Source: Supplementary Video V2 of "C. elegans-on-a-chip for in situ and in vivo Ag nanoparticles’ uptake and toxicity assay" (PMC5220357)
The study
The authors build a PDMS microfluidic chip in which a single C. elegans is incubated in a small round chamber (1.5 mm wide, 50 µm deep) with or without silver nanoparticles, then moved into an adjacent wedge-shaped channel, where body size, distance travelled and reporter fluorescence are measured without chemical anaesthetic.

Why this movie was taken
It illustrates the channel part of the chip. The channel narrows from 100 to 20 µm at a constant depth of 50 µm, and worms are drawn into it by suction applied through the outlet reservoir. The movie appears to be plain transmitted light with no fluorescent marker, in a single panel; the two long parallel lines are presumably the channel walls. Strain, nanoparticle treatment, worm age, direction of suction, frame interval and scale are not stated for this movie. No clock or scale bar is visible in the first and last frames.

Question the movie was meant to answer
What happens to the position, posture and movement of a worm in the wedge-shaped channel of the chip?

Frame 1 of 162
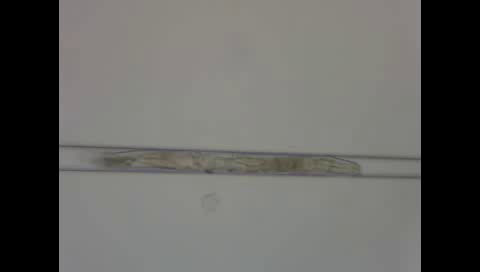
The worm is held nearly straight because its body fills most of the channel's width, leaving little room to bend from side to side. A nematode normally moves by contracting dorsal body-wall muscle while relaxing ventral muscle, then the reverse. Motor neurons coordinate the alternation, and the pressurised body cavity and elastic cuticle turn it into waves of bending. Because C. elegans lies on its side when it crawls, those waves need lateral space; in other confined-worm experiments, tight walls flatten them. Here the mid-body touches or nearly touches both walls, while the two ends taper away from them, and the channel itself narrows slightly toward the blunter end.

That blunter end is probably the head, but I can't make out a pharynx, so the orientation is a guess. The opposite end is dark and blurred, either out of focus or moving. Without a label, contrast comes from the tissues themselves: the darker patches along the trunk are probably granule-rich intestine, and the paler stretches may be gonad or other tissue.

The test is whether suction and the tapering walls immobilise the worm without anaesthetic, or whether it can still push, shorten or slide. One frame shows confinement and a straight posture, not whether the muscles are active or whether flow is moving the animal.

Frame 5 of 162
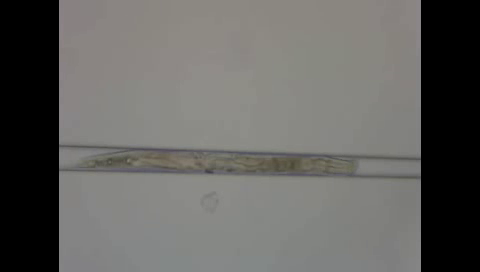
The worm's trunk stays in place while its two ends shift slightly, as expected if the walls grip the widest part of the body and leave the tapered ends some freedom. The dark intestinal patch and the pale mid-body hold their positions along the channel, so neither suction nor crawling has carried the animal anywhere. The blunt end, which slanted down against one wall, now sits squarer in the channel and its tip has drawn back very slightly. This is probably a small head bend or roll driven by local muscle, though a change in flow could also nudge it.

The opposite end has resolved into a slender point with bright, droplet-like spots inside, perhaps gut or fat granules. That taper fits a tail and modestly supports the head assignment. Its apparent lengthening is not good evidence of body extension, because refocusing or the video sharpening after its start could reveal a tip that was already there.

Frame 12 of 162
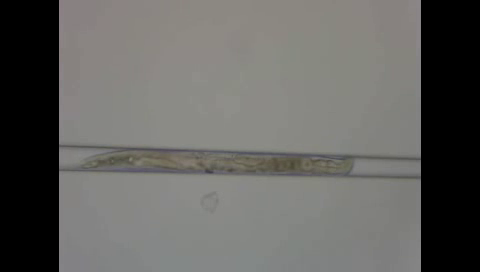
The worm bends its front end across the channel and holds the bend, while the walls keep the trunk in place. The blunt tip draws back by roughly 2% of body length, mostly early in the interval, and its outline rounds into a curve against one wall, with the nose turned toward the other. Muscle shortening along one side of the head probably produces this bend, and the retraction may be mostly the bend itself. Suction pressing the tip on the wall could look similar, but the mid-body and dark intestine barely move, so the whole animal is not being dragged.

A round body has now come into view just in front of the dark intestine, with paired lines running forward from it. This is probably the terminal bulb of the pharynx, which in C. elegans sits directly ahead of the gut. Its distance from the tip, about a sixth of body length, is plausible for a pharynx; because the pharynx's share of the body falls as a worm grows (PMC10661912), and the head is bent here, it does not fix the animal's age. This strengthens the head assignment, though pumping cannot be resolved.

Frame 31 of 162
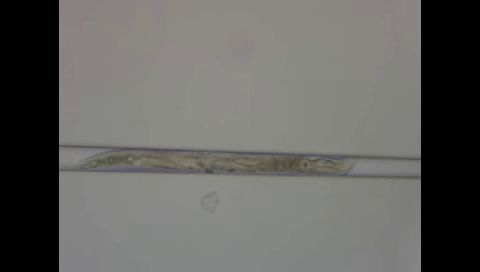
The worm keeps its head flexed while the walls hold the trunk in place, so this looks like a sustained posture rather than the start of a crawling wave. The bend changes form early in the interval: the rounded front becomes a straighter, oblique edge, then stays nearly the same. The pharyngeal bulb moves back by only about 1% of body length, and the tail shifts at most slightly the same way, while the mid-body holds. Small local muscle shortening or slight rolling of the head fits this better than transport by suction, though steady flow could help hold the pose.

A dark centre gradually appears in the round bulb. It is probably the grinder, the cuticular plates that crush bacteria, which strengthens the identification of the pharynx and head. A small roll or refocus could have revealed it, so it is not evidence of pumping. The wavy line ahead of the bulb, on the inner side of the bend, may be folded cuticle where that side is shortened, but pharyngeal edges could look similar.

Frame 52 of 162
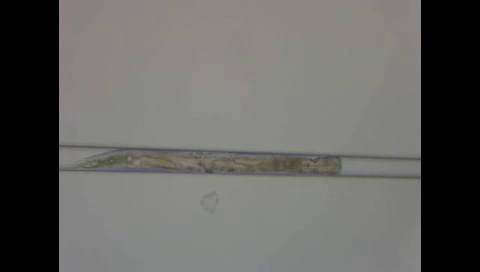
The worm releases its sideways head bend and then draws its snout back, while the walls still hold the trunk. The oblique front persists at first, then rounds toward the channel's midline, and finally the tip retracts quickly into a blunt, square end. The retraction is about 4 to 5% of body length, yet the pharyngeal bulb moves about 1% toward the tip. The visible head therefore shortens by roughly a third, so this is not backward crawling or suction dragging the whole animal.

So large a shortening is probably a bend through the channel's depth, foreshortening the head, perhaps with some real muscle contraction. In C. elegans, head muscles are innervated in finer sectors than the trunk's, so the nose can bend in several directions. Flow pushing the nose aside remains possible.

The wavy line ahead of the bulb persisted as the head straightened, which weakens my suggestion of cuticle folded by the sideways bend; a pharyngeal edge now seems at least as likely.

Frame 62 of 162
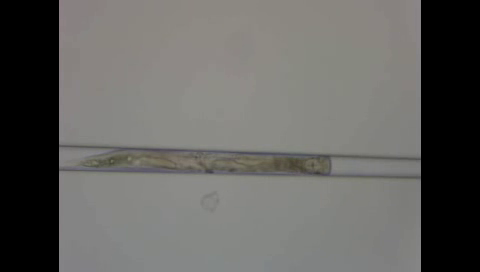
The worm appears to be folding its head through the channel's depth, while the walls still hold the trunk. Its front edge retreats by about 4% of body length, fastest midway and then slowing, as the pharyngeal bulb advances about 2% toward it. The gap between them falls by nearly half, leaving only about two-fifths of the length seen when the head was flexed sideways. Muscle shortening alone can't plausibly compress the head that much, so the front edge is probably now the outside of a bend rather than the nose tip, with the snout turned above or below.

Head and neck muscles probably drive the fold; opposing flow could push the snout back, but would not by itself draw the bulb forward. The mid-trunk and tail barely shift, so this is not crawling. The grinder now shows as a clear cross. The wavy line vanishes while the bulb stays visible, favouring a head-surface edge or cuticle fold over my pharyngeal-edge reading.

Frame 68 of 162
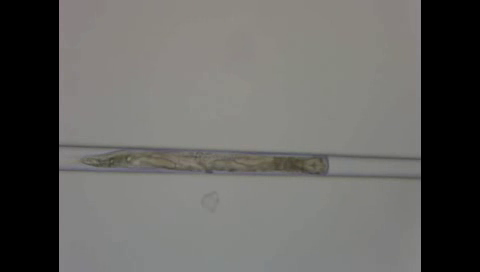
The worm keeps tightening the head fold, but much more slowly, as if the bend were nearing its limit. The front edge retreats about 1% of body length while the grinder advances by roughly half as much, so the gap between them shrinks by roughly another quarter. The dark gut behind the bulb barely moves. This supports a bend through the channel's depth: simple suction or backward crawling should carry the edge and bulb the same way. The grinder's cross stays recognisable throughout, so the bulb itself has probably not rolled or tilted much, and most of the bending is ahead of it.

The tail also moves slightly. Its tip swings gradually from near one wall toward the channel's midline, with almost no shift along the channel. Tail body-wall muscle is probably bending this tapered end, although a small roll or flow could do the same. No bend travels through the gripped trunk between head and tail, so the worm makes no progress along the channel.

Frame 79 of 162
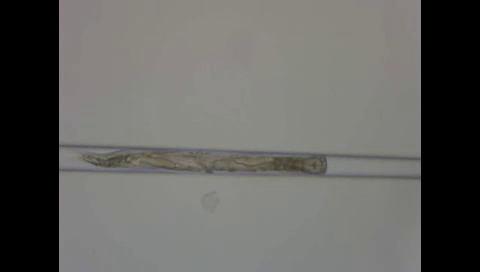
The worm goes on curling its tail while its trunk stays gripped. The tail tip swings steadily past the channel's midline toward the wall it had been facing away from, and the tail becomes concave on that side. The tip also draws in very slightly, by less than 1% of body length, which the curl itself could account for. A bend that deepens in place fits sustained shortening of tail body-wall muscle on the concave side better than flow, which should tend to straighten or sweep a free tip, though a small roll remains possible. The curve does not travel into the trunk.

The head fold also creeps tighter: the front edge retreats by about 0.7% while the grinder edges forward, so it has not quite reached its limit.

A dark spot beside the mid-body could be taken for the vulva, but it lies in the line of the opposite wall and fades as that wall loses focus while the worm's own tissue gets crisper. It is more likely a mark on the wall, so which way is dorsal, and hence whether the tail is bending dorsally or ventrally, can't be told.

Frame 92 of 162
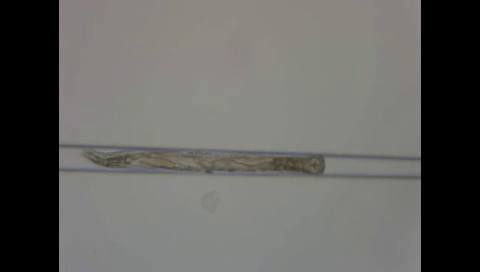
The worm deepens its tail curl until the tip lies close to the wall it was approaching, swinging by roughly a fifth of the channel's width. The tail is now a smooth arc, with its concave side facing that wall. This gradual, one-way movement fits continued shortening of tail body-wall muscle on the concave side, although a slow roll could contribute. The arc still does not pass into the gripped trunk, whose tissues shift by no more than about 0.15% of body length, so the worm is bending without travelling.

At the head, the front edge retreats by just under 1% of body length, mostly late in the interval. The bulb no longer clearly advances, and it and the dark gut keep their places within what can be measured. The retreat is therefore probably a last tightening of the fold, though a small backward push by flow on the folded snout would look the same. The grinder's cross stays readable, so the bulb has probably not tilted with it.

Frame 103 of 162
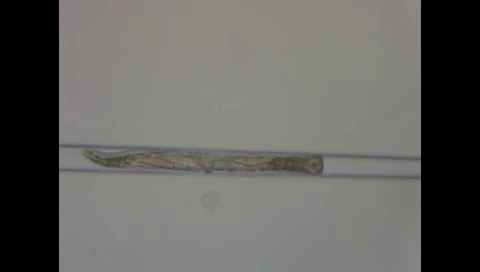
The worm now mostly holds its posture, with the tail curled and the head apparently still folded between walls that touch the trunk. The tail tip has stopped swinging and stays close to the wall it reached. Continued muscle tension could hold the curl there, as could wall contact or friction, since a paused bend alone does not show that muscle is still active. The curl still does not advance into the trunk as a crawling wave.

The front edge retreats by about half a percent of body length, and this time the body behind it follows: the bulb, the dark gut and the mid-body all shift tailward by about 0.2 to 0.3%, while the rear trunk and tail stay put. The front two-thirds of the animal is therefore being shortened or pressed back against a stationary rear. Slight muscle contraction, a push by flow or squeezing by the tapered walls could each do this, and it cannot be put down to further head folding alone.

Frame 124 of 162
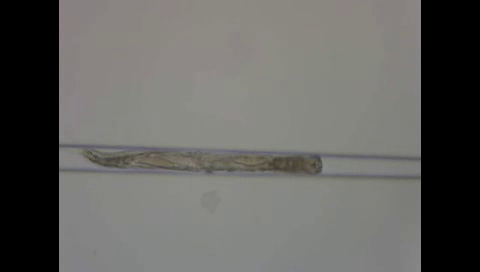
The worm keeps its head folded and its tail curled, with only a slow further tightening at the head. The front edge creeps back by somewhat more than half a percent of body length, while the grinder and the mid-body stay put within what can be measured. The little space left ahead of the bulb therefore narrows slightly. That favours continued folding of the head over the shortening or push along the trunk seen in the last interval, though the movement is small enough that a passive settling of the folded snout could also explain it.

The rear now gives a little: the rear trunk and the curled tail creep tailward by about 0.3% of body length, so the back half lengthens slightly toward the wider end of the channel. The curl itself barely eases and does not travel forward, so this is slippage rather than a crawling wave. Such a long hold could reflect sustained muscle tone, or a body simply wedged in the pose it reached. The grinder's cross stays readable, but no pumping rhythm can be resolved.

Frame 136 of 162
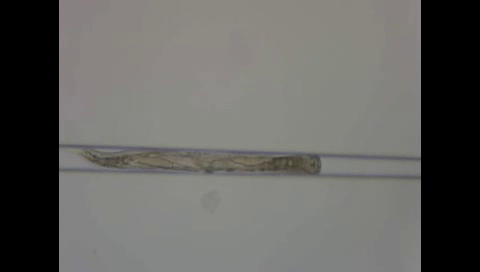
The worm holds its folded head and curled tail but slips very slightly backward, tail first, toward the wider end of the channel. The mid-body, rear trunk and curled tail all shift tailward together by about 0.3% of body length, and the grinder, the dark gut and the front edge move the same way by a similar or smaller amount. Because front and back move alike, the small retreat of the front edge is mostly this slip, and the head fold has nearly stopped tightening. It has probably reached the most compact form its tissues and the channel allow.

The tail tip reaches a little further back along its wall with its curve nearly kept, and since the trunk goes with it, easing of the tail muscle is not needed to explain this. The tapered walls squeezing the body toward the wider end, flow, or a weak backward effort could drive the slip; no bending wave accompanies it.

The wavy line running toward the gut also looks more continuous, and is possibly a gut–gonad boundary. A slight roll or clearer image detail could explain that, so it isn't good evidence of organ movement.

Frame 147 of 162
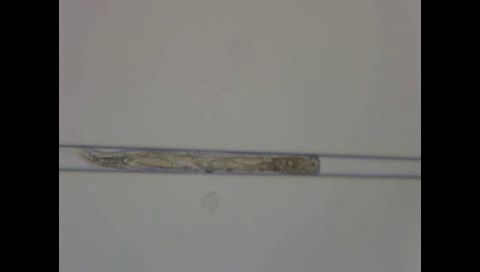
The worm has all but stopped moving, with its head still folded and its tail curled. The front edge retreats by at most half a percent of body length. The grinder, dark gut, mid-body, rear trunk and tail drift the same way by about 0.1 to 0.2%, close to the limit of measurement. The tailward slip of the last interval has therefore slowed rather than reversed, and little is left that needs further head folding.

Stillness alone can't distinguish sustained muscle tone from a quiet animal wedged in its last pose. The bulb and its grinder keep much the same look, and no pumping can be read from them.

Pale, elongated compartments show in front of and behind the mid-body. Two gonad arms would lie this way in a hermaphrodite, though gut boundaries could look similar, and I can't identify a vulva between them.

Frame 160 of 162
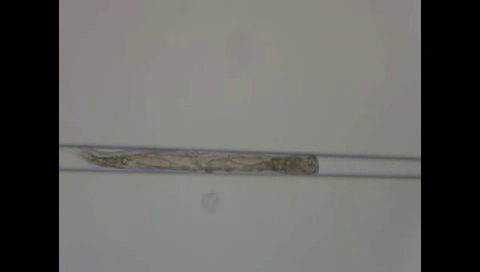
The worm keeps its folded head and curled tail to the end of this interval but slips backward again, tail first. The bulb, dark gut and mid-body shift tailward by about 0.5 to 0.6% of body length, the rear trunk and tail by about 0.3 to 0.4%, and most of this happens in a few frames just after the interval begins. The front edge goes back by about half a percent along with them, so it is carried by the body rather than folding further. A brief weak contraction, flow, or friction giving way under the squeeze of the tapered walls could each cause such a step. The grinder's cross is readable, but no pumping can be resolved.

Across the movie, the walls prevent crawling but not bending: the head flexes and folds and the tail curls, probably by local muscle shortening, and neither bend travels through the trunk. The hold is not absolute, because since the tail finished curling the trunk has slid about 1% of body length toward the wider end. The late stillness could be sustained tone, quiescence or confinement; this movie can't separate them. If the head is folded as I think, end-to-end length now underestimates true body length.

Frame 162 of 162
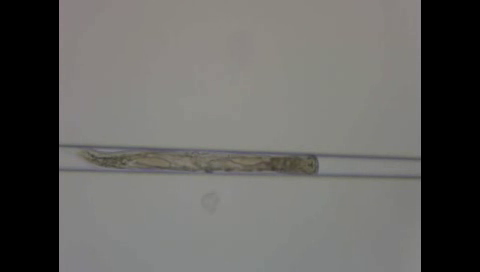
The worm does not visibly change over these last two frames: the folded front edge, the grinder, the dark gut, the mid-body and the curled tail tip all keep their places. The slow tailward creep of the body does not measurably continue, but the interval is too short to show that it has stopped.

The stillness confirms only that the trunk and both bent ends are stable at this moment. It doesn't show whether head and tail muscles are still holding tension, or whether the channel walls alone keep the worm in this pose.

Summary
C. elegans crawls by passing alternating dorsal and ventral muscle bends along its body, which needs lateral space. Here the walls confine the trunk throughout, leaving only the tapered ends free to bend (no clock, so times are frame numbers). From frames 1 to 31 the head, identified by a probable pharyngeal bulb and grinder, flexes sideways against one wall and holds there. By frame 52 the bend releases and the snout draws back. From frames 52 to 68 the front edge retreats while the bulb advances toward it, so the head is probably folding through the channel's depth. From about frame 65 to 92 the tail swings from near one wall to the other and curls. After that both poses are held, but from about frame 92 to 160 the body slips slowly tailward, toward the wider end of the channel, by about 1% of body length, with a small step at frames 147–152. Local muscle shortening probably drives both bends, with flow as a possible contributor. Neither bend travels through the trunk.

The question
Partly answered. Position: the worm makes no forward progress; its trunk holds to within about 1% of body length, and what shift there is goes backward after frame 92. A dark spot at mid-body that never moves belongs to the wall, not the worm. Posture: the trunk stays nearly straight, the head goes from sideways flexion (frames 12–31) to a probable fold (62 onward), and the tail curls (65–92). Movement: local bending early, then near stillness apart from the slow slip, without crawling. In the authors' chamber movie (Video V1) another worm, free of side walls, bends its whole body, which fits confinement limiting movement here. It is a different animal and setting, though, and there is no suction-off control, so wall grip, suction and the worm's own quiescence cannot be separated. Loading into this channel and release are not shown. One animal with unknown treatment says nothing about silver toxicity.

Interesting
1. The gap between front edge and grinder shrinks nearly fourfold from frame 31 to 79 and stays short, and apparent body length falls by roughly 15%. A depth-wise head fold would make length measurements here underestimate body size. In other work some swimming worms make left-right bends that are strongest in the head (PMC12593005), so such a bend is possible, although the channel is only 50 µm deep. I am fairly confident of the shortening, moderately of the fold. Focal stacks, or a muscle or pharynx reporter, would test it.

2. Head and tail bend at different times while the trunk stays straight. Wall contact may block wave propagation, or the end muscles may act locally. Confidence is moderate, because flow or rolling could contribute. Calcium imaging of body-wall muscle, with suction on and off and in wider channels, would separate these.

3. The worm bends little after frame 92 yet slides tailward. I am confident of both, not of the cause. The slide could be the taper squeezing the body out, flow, or weak backward effort; reversing or stopping the suction, or a paralysed worm, would tell. The stillness could be quiescence, tone, fatigue or wedging: worms slightly compressed in 50 µm chambers sleep nearly four times as much as in wide ones (PMC6834590), but sleeping adults hold the head straight (PMC7939084), unlike this folded head. Release, gentle touch, muscle calcium imaging and sleep-defective mutants could distinguish these.

